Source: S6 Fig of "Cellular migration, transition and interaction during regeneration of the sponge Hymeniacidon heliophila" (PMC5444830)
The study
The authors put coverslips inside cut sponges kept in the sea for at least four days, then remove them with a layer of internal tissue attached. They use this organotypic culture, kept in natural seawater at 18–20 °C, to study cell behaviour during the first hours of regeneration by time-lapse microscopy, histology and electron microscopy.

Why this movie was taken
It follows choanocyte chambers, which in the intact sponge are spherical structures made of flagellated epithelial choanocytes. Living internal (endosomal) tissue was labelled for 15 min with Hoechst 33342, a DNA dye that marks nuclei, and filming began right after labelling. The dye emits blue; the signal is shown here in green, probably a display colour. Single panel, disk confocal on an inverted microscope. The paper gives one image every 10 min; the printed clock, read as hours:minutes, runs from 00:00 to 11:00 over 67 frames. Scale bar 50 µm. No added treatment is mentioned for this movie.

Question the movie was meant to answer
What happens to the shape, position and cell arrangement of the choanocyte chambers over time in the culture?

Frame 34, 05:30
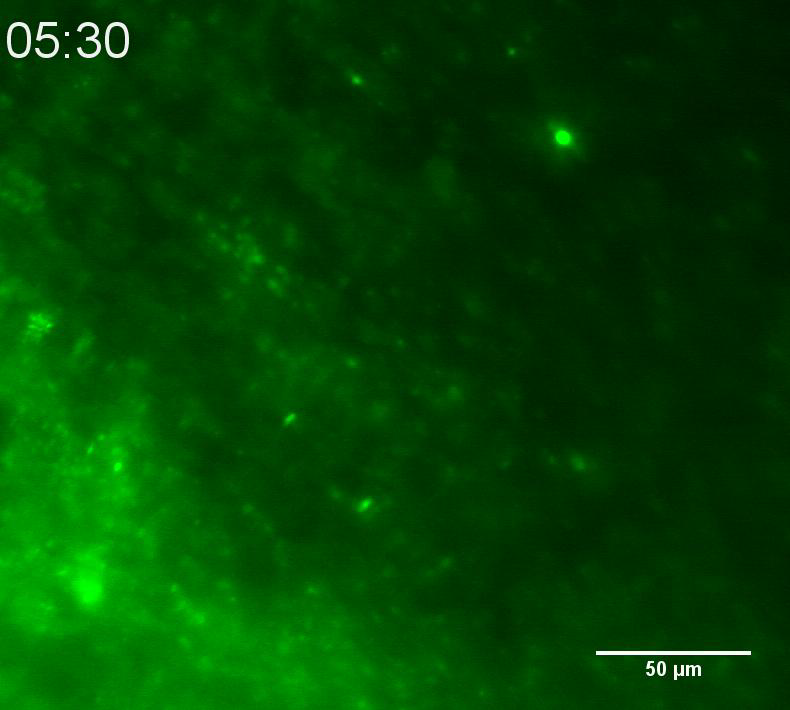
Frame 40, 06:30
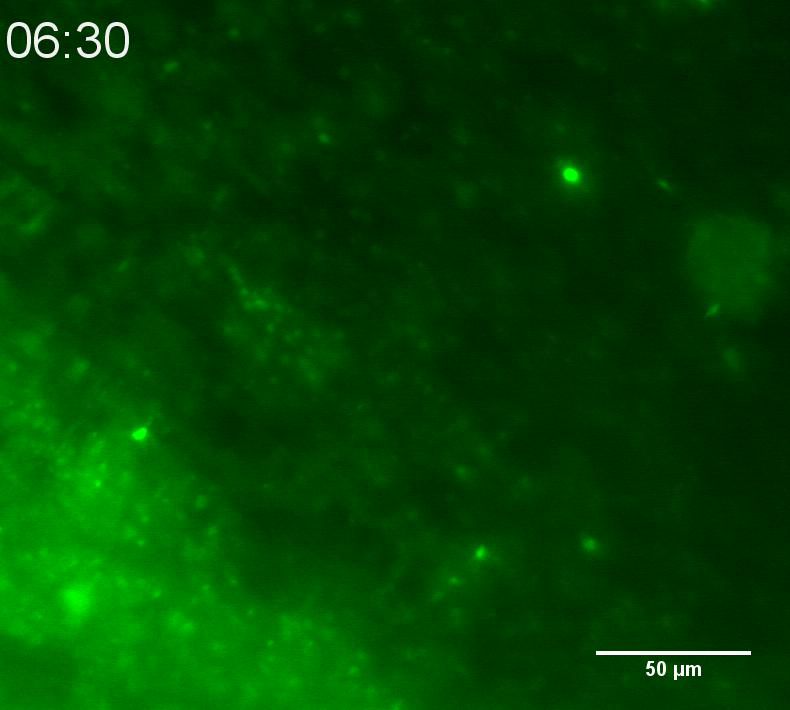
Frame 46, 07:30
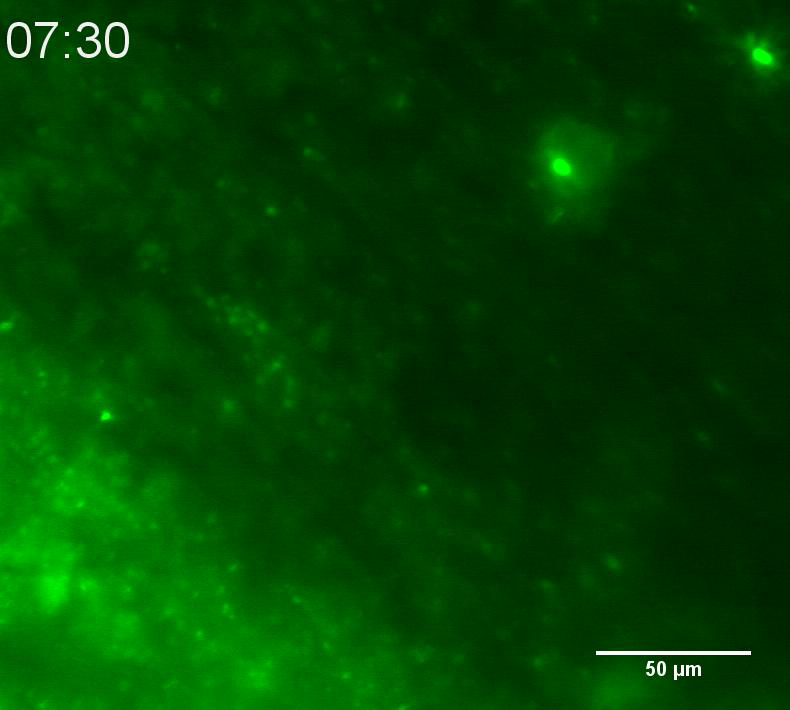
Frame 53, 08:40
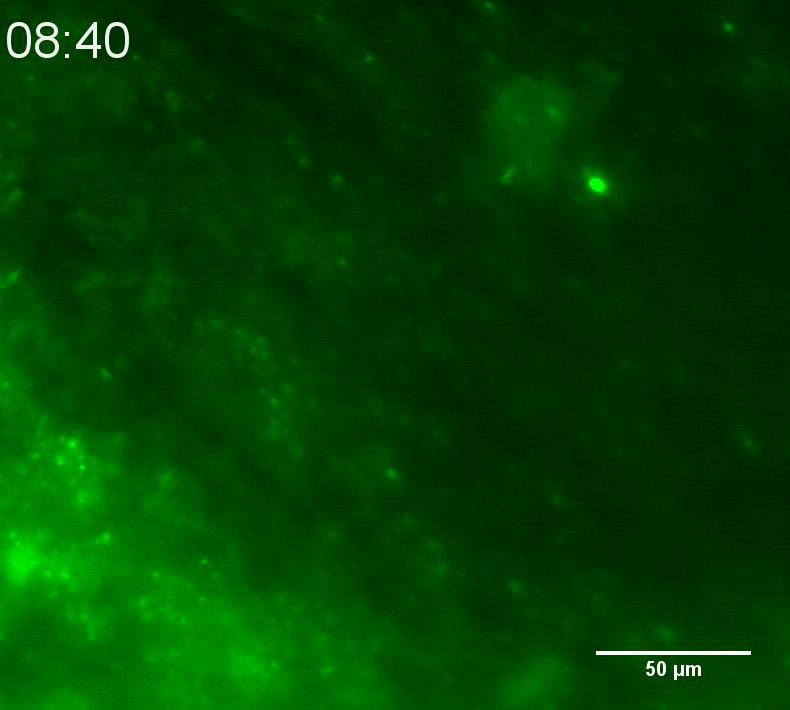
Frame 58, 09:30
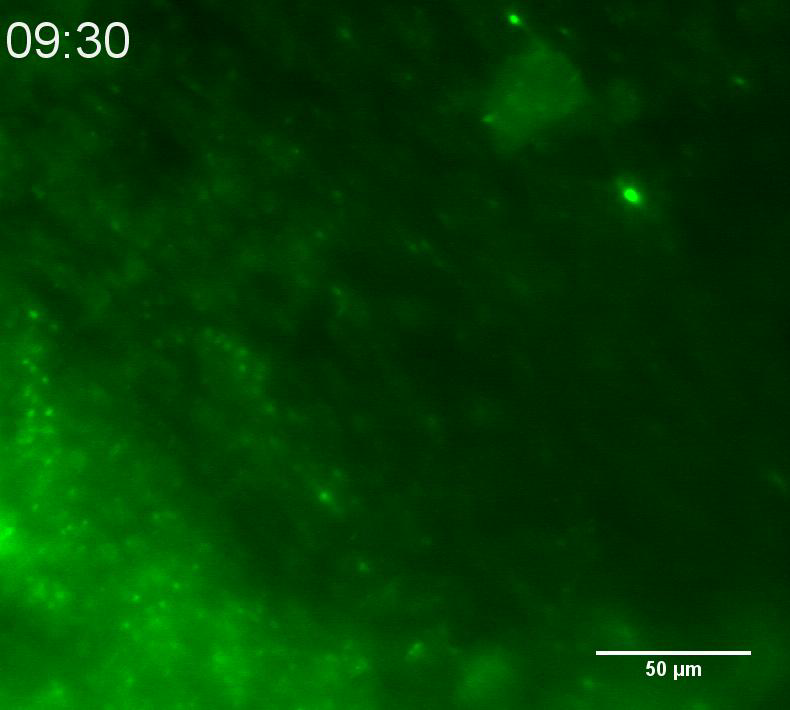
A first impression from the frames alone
Two choanocyte groups come together into one body, then show as two again. The groups approach over hours, from about 66 µm between centres at 00:10 to about 20 µm at 06:10. They form one continuous body about 45 µm long at 06:30, and two parts are visible again from 07:30. Chamber fusion followed by splitting, side-by-side compression by tissue flow, and overlap in depth are all possible. Reversible contact between chambers would bear on how a choanoderm is rebuilt, because it would mean that chambers in cultured tissue are not fixed units. Nuclei alone show meeting in this plane, not joining of walls.

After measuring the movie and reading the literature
Sponge chamber passes near slower, deeper cell nuclei
What looks like two groups of sponge feeding cells joining and then parting is better explained by one moving chamber reaching slower nuclei that lie partly in a deeper layer, as a second focal plane of the same recording suggests, though this is one event and is not proven.

In this culture a mass of tissue flows over a basal sheet of cells. The first reader saw a moving choanocyte chamber meet a looser cluster, become one body, then show as two parts. This is one event in one field, and wall, lumen and cell exchange cannot be tested with one nuclear dye.

The change in the image is real. Centre distance fell from about 60 µm to 13-20 µm in frames 39-43 and then stayed near 21-25 µm. The dark gap closed in 8 of 8 frames 38-45 and reopened unevenly from 46. But the 45 µm 'one body' is weak: linking depends on the threshold, and the chamber's own cluster reached 38-54 µm before contact.

S9 offers a depth test. Its green plane at frame n+33 is S6 frame n (correlation 0.83-0.90); its red plane is the basal epithelium. In 9 of 9 frames 33-41 the lower group is weighted more to the basal plane than the chamber is. Its spots lie on basal nuclei more than chance in 7 of 9 frames, the chamber's in 1 of 9. At least two of those basal nuclei barely move, while the chamber travels about 12 µm/h down the image and the lower group about 3. So I favour a chamber carried by flow reaching slower nuclei, with overlap in depth helping to close the gap (about 60%).

Results against this reading are substantial. Only about 25 of 76 lower-group spots have a basal partner, so two thirds are not explained by blur from below. At frames 42-43 the depth difference reverses. The group's red/green ratio is well below that of typical basal nuclei elsewhere. A real loose choanocyte group squeezed beside the chamber is therefore the main rival (about 27%), and the group's identity through frames 21-33 is unsure. Fusion then splitting has no positive evidence beyond the closing gap (about 3%).

No movie repeats it (0 of 3 opened; S9 is the same event). In S5, neighbouring intact chambers keep separate outlines. The paper describes chambers pushed by flow, losing their sphere shape with choanocytes staying close; Fig 10 marks one chamber only, and Fig 12 uses the same field for basal cells. Searches found no live report of reversible chamber contact, but this movie does not establish one. What is seen: approach, closed gap, reopening, and deeper weighting of one group. What is inferred: the identity of the deep nuclei and the cause of the parting. A by-product: S6 time zero appears to be about 5.5 h into the S9 recording.

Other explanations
1. A real loose choanocyte group pressed beside the chamber by tissue flow, with no joining (about 27%). For: small green nuclei in B without red partner (51 of 76), a loose group early, upstream A faster, and the paper's account of chambers pushed by flow. Against: B's deeper weighting in 9 of 9 frames; B's identity through frames 21-33 is unsure.
2. One chamber stretching and loosening, its own lower half taken for B (about 9% as sole cause). For: A alone reached 38-54 µm before contact; bands at +14 to +20 µm. Against: a separate band converges with A from +61 to +33 µm.
3. Fusion then splitting (about 3%). For: the green gap closes in 8 of 8 frames 38-45 and reopens. Against: no wall, lumen or cell exchange shown; length not distinctive; gap flickers.
4. Noise or focus failure alone (about 1%): convergence is smooth over hours.

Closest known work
Nearest: PMC5444830 (opened), the source. Same: this chamber carried by flow and deforming, choanocytes staying close. Left over: only the projected meeting and parting with the lower group, which I attribute mainly to passage and depth overlap, so nothing firm is new.
PMC4556153 (opened, passages): Halisarca dujardini chambers near a wound disintegrate; new ones form by association of disaggregated cells. Differs: fixed material, no live meeting and parting.
PMC4782300 (opened, passages): Amphimedon chambers are clonal or chimeric, with proliferation and late recruitment of single choanocytes; no chamber fusion in passages found. Differs: metamorphosis.
PMC4536211 (opened, passages): Oscarella, spreading and fusion of epithelial sheets. Differs: pinacoderm closure.
PMC13582140 (opened, passages): same species, microexplant; nothing on chamber contact in passages read.
Nine searches with openly licensed titles and abstracts gave no live report of reversible chamber contact.

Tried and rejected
Spot linking as a test of 'one body': threshold dependent. Block-matched flow as a strain map: too noisy (correlations mostly 0.35-0.6). Following single choanocyte nuclei through contact: not done; patch correlation is weak. The red-plane gap as a decisive test: downgraded, because red shows other nuclei. My earlier wording that B is a row of basal nuclei was narrowed after a check: only about a third of its green spots have a basal partner. S5 as a control is limited: other tissue and contrast, no nuclear label. Seeds were placed by eye; distances after frame 38 are the least certain.

